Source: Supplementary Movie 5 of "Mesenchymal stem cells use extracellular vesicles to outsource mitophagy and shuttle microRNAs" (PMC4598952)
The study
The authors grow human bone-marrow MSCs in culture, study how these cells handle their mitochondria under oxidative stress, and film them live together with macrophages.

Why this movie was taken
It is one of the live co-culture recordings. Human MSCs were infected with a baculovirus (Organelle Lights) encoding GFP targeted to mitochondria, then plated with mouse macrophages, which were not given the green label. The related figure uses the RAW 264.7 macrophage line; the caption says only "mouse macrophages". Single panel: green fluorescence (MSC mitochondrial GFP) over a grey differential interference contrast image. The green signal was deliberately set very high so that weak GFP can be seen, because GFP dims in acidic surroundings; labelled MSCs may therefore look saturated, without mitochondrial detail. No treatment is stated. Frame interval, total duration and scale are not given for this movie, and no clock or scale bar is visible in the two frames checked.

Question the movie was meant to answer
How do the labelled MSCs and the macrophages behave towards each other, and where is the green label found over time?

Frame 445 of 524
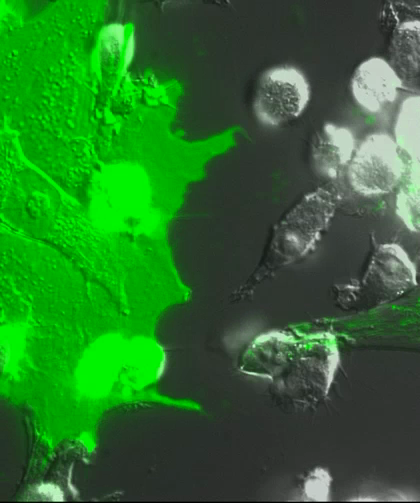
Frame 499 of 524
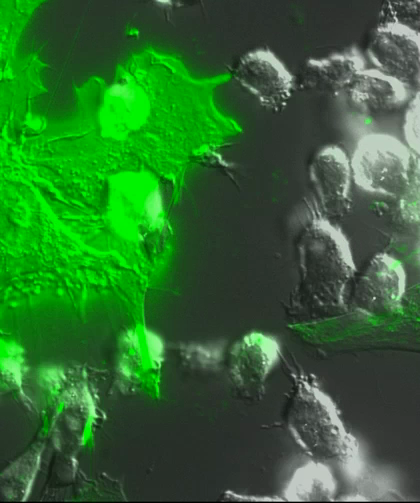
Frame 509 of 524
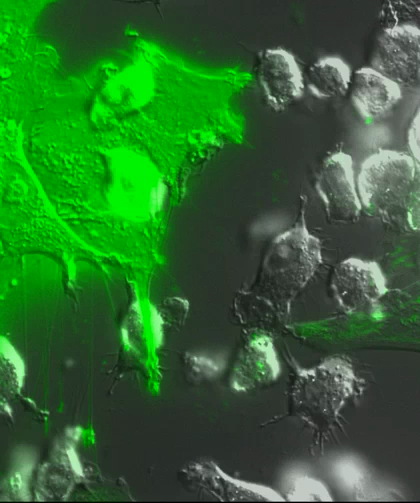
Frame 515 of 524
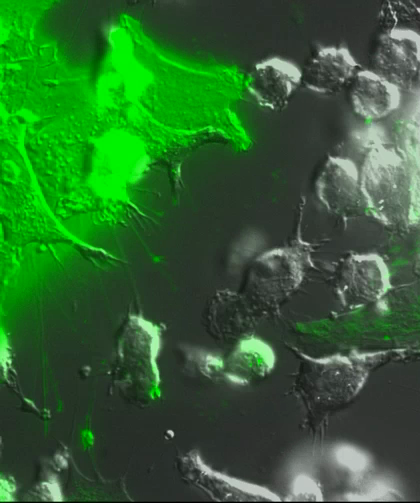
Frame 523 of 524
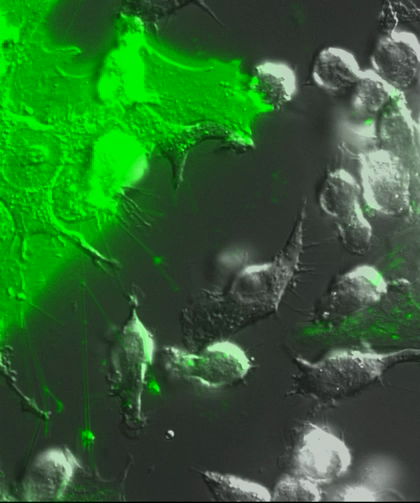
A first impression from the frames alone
The strand between presumed sisters may have lifted out of focus rather than broken. Seen: a narrow strand joins the sisters at 389-418. From 433 a blurred grey body or band lies between the outer cell and the MSC edge, and it stays on that side of the outer cell through 523. At 493-499 a fine line reaches toward it from the MSC-edge macrophage. At 515-523 it sharpens into granular material with label where it joins the outer cell. The notes say the strand was lost from view. Inference: a suspended bridge, a raised tail or a perched third cell could explain it. If it is continuous, the outer cell is not fully isolated from the MSC region, which weakens the best late retention test.

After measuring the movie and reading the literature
Blurred clump is probably not the sisters' strand
In one pair of macrophages that appear to be sisters, the thin strand between them is lost, and the fuzzy object later seen between them is probably a separate clump of material like one the macrophages carried before the division, although its track is broken for about 50 frames.

The question is whether two presumed sister macrophages stayed joined after one moved off the labelled MSC. If so, the outer one is a poor test of whether macrophages keep MSC label once away from it. Everything here rests on 1 pair in 1 movie, filmed in one plane, without membrane, nuclear or death stain. The file holds 274 distinct images among 524 frames.

The sightings hold. A rounded cell becomes two at about 300; division is inferred, no spindle is seen. A thin strand joins them in parts of 389-417, and a blurred body later lies between the outer cell and the MSC margin.

The inference that this blur is the strand is not supported. Strand and patch are visible together at 415-428. A similar body sits by the presumed mother from about frame 50, is granular at 65-86, and is granular again beside the daughters at 305-319. The weakest point between the two cells stands 48-101 grey levels above background with the strand in view at 415-428, 10-41 along a beaded chain at 430-440, and 0.8-2.1 in 6 of 6 distinct images at 442-453, against 0.2-0.9 in empty field. The inner sister's free tips stop short at 440-442. Later touches at 495 and 504 are new processes from the inner macrophage.

Several measurements go the other way. Five of the six gap values lie above their own control, and all 10 images tested at 455-489 do, so haze or a faint thread remains possible. The control failed at 512 and 521. The chain at 434-440 may contain strand remains. Tracking is broken at 364-413, and a second body at 356-362 matches the late one as well as the first does. The body also shows weak diffuse green at 485-512, from MSC glow or true label.

At 515-523 strong green arrives with a lobe of the outer macrophage that extends over the body. That this is engulfment is untested.

The likeliest reading is a separate passenger, perhaps debris, plus ordinary parting of a bridge or tail. Neither of 2 other movies opened shows a comparable event; in Movie 3 one pair separates with no body between.

Figure 3, the text passages and supplement text say nothing of this; Figures 2 and 5 were not opened. Bridge thinning and tethering of dying cells are known. The strand is thus a weak objection to the outer cell's isolation at 442-453, but renewed contact through the body at 495, 504 and possibly 521 means it is not cleanly isolated to the end.

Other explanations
1. Strand lifted out of focus and still continuous (about 10%). For: strand enters the blur at 426-430; beaded chain at 434-440; faint excess over empty field afterwards. Against: 6 of 6 images at 442-453 near background; a body of that kind was there before; the body is about 43 px wide, far wider than the strand.
2. Raised tail or retracted stump of the outer cell, including strand remains (about 10%). For: it follows the outer cell from 442 and joins it at 519-523; weak green at 485-512. Against: granular texture unlike the outer cell; similar body before the division.
3. A different passenger, the second body seen at 356-362 (about 20%, part of the 80%). For: it was present, and its size and texture match equally well. Against: nothing measured separates it from the first body.
4. A living perched third cell (about 10%, part of the 80%). For: near cell size. Against: bead-cluster texture, no nucleus or spreading seen.
5. Compression or display artefact (under 1%): it moves, sharpens and is touched by cells.

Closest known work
Nearest opened: PMC9730121 (review of abscission; passages). Same: daughters linked by a thinning bridge as they move apart, cut by ESCRT or possibly by traction. Differs: marked bridges, no passenger body.
PMC4669715 (passages). Same: phagocytes bind apoptotic cells, and tethering can be distinct from engulfment. Differs: engineered receptor, no division.
Left as new, if the body is one passenger: external material carried through a macrophage's division. This is unproven here.
Search abstracts only, not opened: PMC2535564 (internal cargo shared at macrophage division); PMC10820749 (dying cell handed from Müller glia to microglia); PMC7994562 (midbody remnants; the body here is nearly cell-sized).

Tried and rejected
Segmentation of the early body failed: first boxes caught the mother cell, corrected ones at 69-82 filled the box, so no early size or green value is used. Tracking through 364-413 at high gain failed. Size and texture matching was rejected as an identity test because the second body at 358 matches too. The empty-field control failed at 512 and 521. No frame interval was found, so no times are given.

